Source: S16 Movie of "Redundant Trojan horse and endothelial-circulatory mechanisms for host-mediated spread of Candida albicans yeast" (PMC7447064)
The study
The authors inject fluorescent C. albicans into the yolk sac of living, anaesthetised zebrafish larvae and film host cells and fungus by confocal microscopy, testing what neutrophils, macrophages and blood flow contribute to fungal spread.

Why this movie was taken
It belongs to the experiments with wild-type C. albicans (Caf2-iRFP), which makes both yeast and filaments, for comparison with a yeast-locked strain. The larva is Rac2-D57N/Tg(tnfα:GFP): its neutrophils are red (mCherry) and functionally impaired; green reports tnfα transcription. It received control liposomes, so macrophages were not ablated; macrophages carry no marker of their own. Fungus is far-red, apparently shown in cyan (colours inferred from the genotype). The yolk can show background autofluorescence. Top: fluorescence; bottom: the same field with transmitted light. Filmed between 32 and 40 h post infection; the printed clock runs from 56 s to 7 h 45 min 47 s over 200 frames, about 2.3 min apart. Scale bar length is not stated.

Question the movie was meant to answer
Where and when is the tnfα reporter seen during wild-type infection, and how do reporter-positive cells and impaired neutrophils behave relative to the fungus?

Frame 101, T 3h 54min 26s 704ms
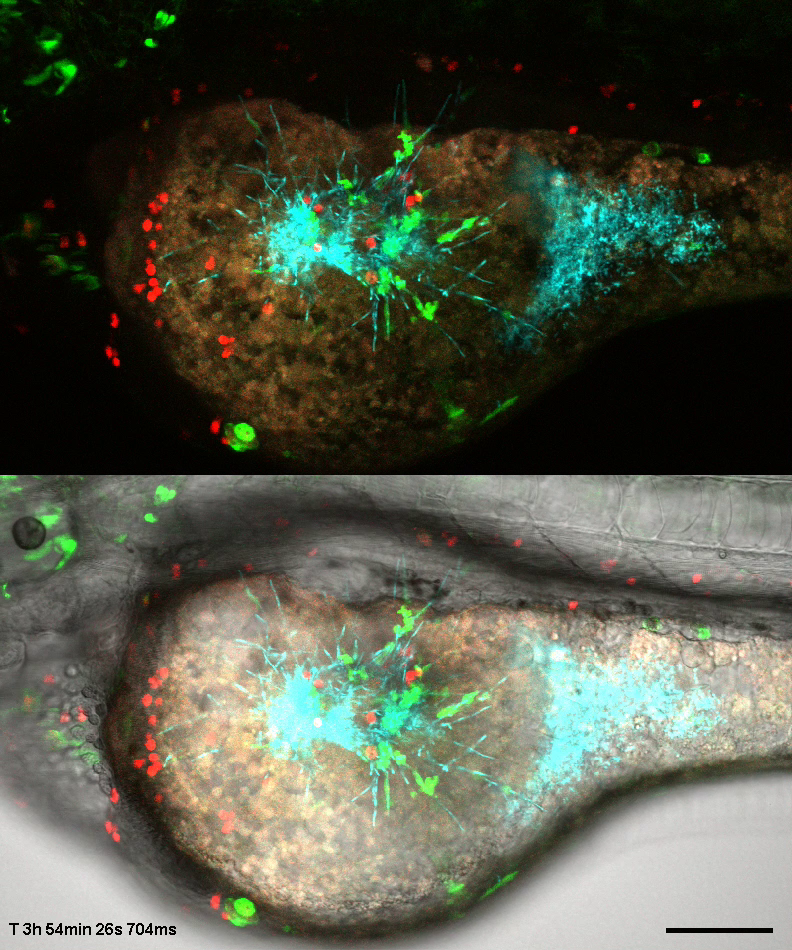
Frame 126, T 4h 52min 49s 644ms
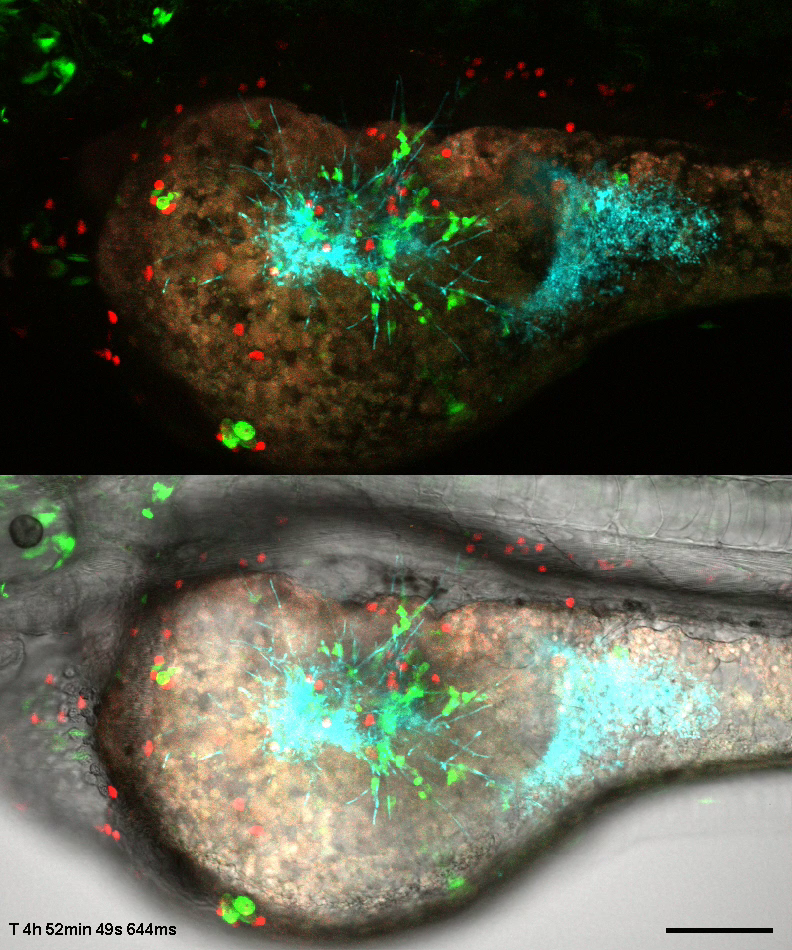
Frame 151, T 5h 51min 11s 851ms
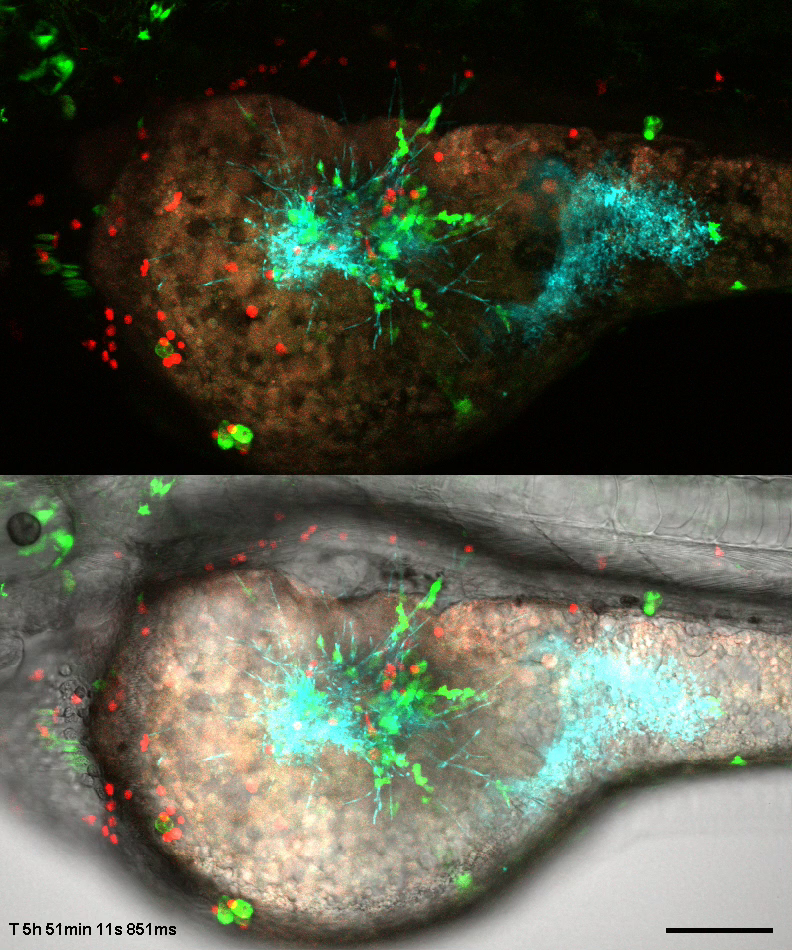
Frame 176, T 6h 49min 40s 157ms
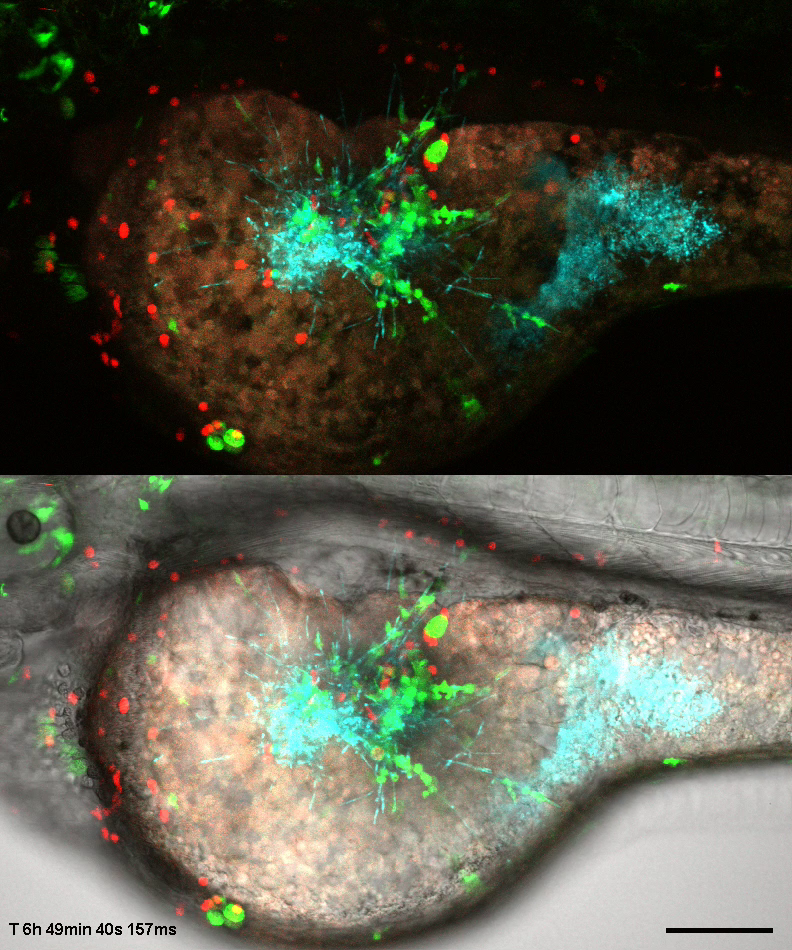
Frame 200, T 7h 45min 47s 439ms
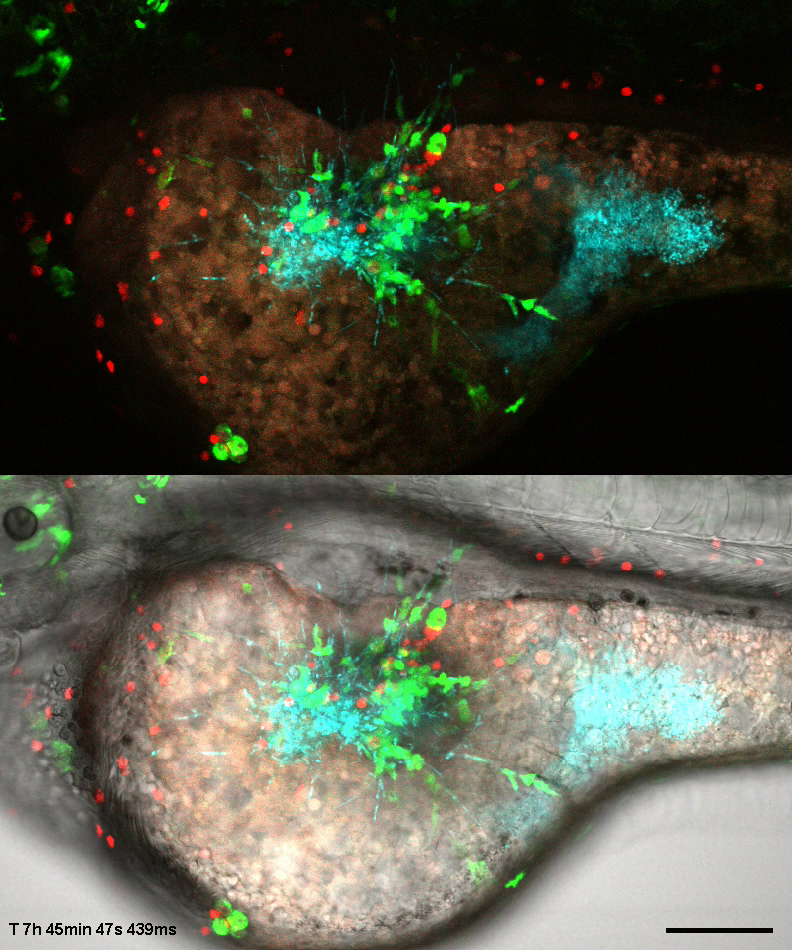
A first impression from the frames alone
Rounded reporter cells descend the anterior border with neutrophils attached and appear to feed a ventral aggregate. Seen: a round reporter cell appears at the anterodorsal edge by frame 109 and moves down with neutrophils beside it. A dimmer one follows from about frame 137, carries its neutrophils ventrally over roughly an hour and reaches the ventral cluster. The pace is far slower than that of free neutrophils, whose positions change between images. Known: the common cardinal vein carries blood across the anterior yolk toward the heart. Inference: these may be heteroaggregates of activated macrophage-like cells and neutrophils rolling along the vein wall, a route by which infection-activated cells could travel or lodge.

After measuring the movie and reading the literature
Slow immune cells travel beside stuck neutrophils
In one infected fish larva, two round inflammation-reporting cells moved slowly down the front of the yolk with disabled neutrophils beside them more often than chance; one then crawled off to the fungus, and the other vanished beside an existing cell cluster without lastingly enlarging it.

What is untested comes first. No marker here shows the vessel wall or identifies macrophages, attachment was not tested, and no uninfected or Rac2-normal reporter larva was available. The counts are two cells in one larva, out of at least four reporter cells seen on this border; the other two had no escort.

Both cells move ventrally along the anterior yolk border with neutrophils beside them, but their fates differ. The first appears at frames 105-106, brightens, and descends for about forty minutes. It then stops, loses its round shape and crawls inward to the fungal mass, without neutrophils. The second, dimmer cell covers about 186 px in 65 minutes.

Because the band is crowded, I compared each path with the same positions at other times. Neutrophils were about twice as frequent around the real cells, and none of 131 time shifts matched in either case, though the margin over the highest shift was narrow, and the second cell was tested only to frame 148. Neutrophil lines run parallel to each cell in the kymograph. The same kymograph also speaks against a simple carrying story: a resident neutrophil sits where the first cell stops, another near where the second starts, and some neutrophils creep slowly with no reporter cell. Co-movement is supported; carrying and shedding are not established.

Neither cell was shown to feed the ventral cluster. The cluster exists at frame 1 and enlarges mostly before frame 101. The second cell disappears between frames 165 and 166, after a smeared last image, with no lasting gain in cluster area. Brightness alone cannot exclude merging, and neutrophils do build up there a few frames later.

The path is probably the common cardinal vein: summed neutrophil positions draw a continuous band from the dorsal vein to the cluster, and the paper states that Rac2-D57N neutrophils cannot leave blood. The pace suggests crawling, not rolling.

In S18 one labelled round macrophage descends the yolk at a similar pace, with a brief neutrophil contact but no lasting escort. Escorted cells were seen in none of three comparable movies, two of which have few border neutrophils.

Fig 7, Fig 4, S9 Fig and the passages read show stills, counts, and macrophages stopping or rolling in blood, but not this pairing. The source is the only paper opened; searches of titles and abstracts gave no direct precedent. I regard this as a small new instance of familiar leukocyte adhesion or crawling. An endothelial reporter, a macrophage marker and seconds-scale imaging in Rac2-normal siblings would decide it.

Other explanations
1) Reporter cells lie on the yolk surface outside the vessel and neutrophils overlap in projection: about 20%. For: in S18 one round macrophage descends open yolk, (229,277) to (300,446) in 29 frames; some reporter cells move both up and down this border (frames 33-66). Against: excess over the same-place null.
2) Neutrophils and reporter cells each creep slowly along the same wall, without carrying: about 15%. For: slow neutrophil tracks without a reporter cell and residents at A's stop and B's start. Against: lines parallel to B at its pace.
3) Passive rolling in flow (first reader): about 7%. For: A and B go ventrally. Against: crawling pace, A stops and turns inward.
4) Neutrophils actively seeking the reporter cell: about 5%. For: several collect round B near frame 150. Against: impaired neutrophils in flow.
5) Chance in a crowded band: about 3%. Against: 0 of 131 shifts for each of 2 cells.
B's end: swept away between frames 165 and 166 about 60%, tucked into or behind the cluster about 40%. Brightness cannot decide: B's own signal (about 7,500-12,800) is similar to the cluster's fluctuation.

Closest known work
Nearest paper opened: PMC7447064 (the source). Same: macrophages slowing or rolling in the bloodstream, entry to the circulation valley, Rac2-D57N neutrophils confined to blood, tnfa-positive macrophage-like cells near infection. Left as new: two tnfa-reporter cells with neutrophils beside them on the anterior border, in one larva.
No other paper was opened. From search listings only: PMC5719257 (Rac2 suppression impairs zebrafish neutrophil migration), PMC4007766 and PMC10503216 (neutrophil luminal interaction and crawling), PMC5332504 (monocyte behaviour in mouse vessels), PMC6520444 (Candida infection imaging in zebrafish). None of these openings mentions macrophages carrying neutrophils. The six searches cover titles and abstracts only, so a precedent may exist.

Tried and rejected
Bright-field temporal variance to find blood flow did not separate vessel from yolk. Automatic tracks discarded: A past frame 140, B beyond frame 148 with the short search radius, and C after it jumped onto B; B was retracked to 165 but the escort test was not rerun on those frames. S14 (36x30 px crop) and S15 (posterior dorsal yolk) could not place the vein. In S18 the neutrophil-distance measure is contaminated by cyan hyphae, which also pass the green mask; by eye a neutrophil touches that macrophage at frame 11, so brief contact with normal neutrophils also occurs. My earlier wording that A 'sheds its neutrophils' was narrowed because of resident neutrophils.

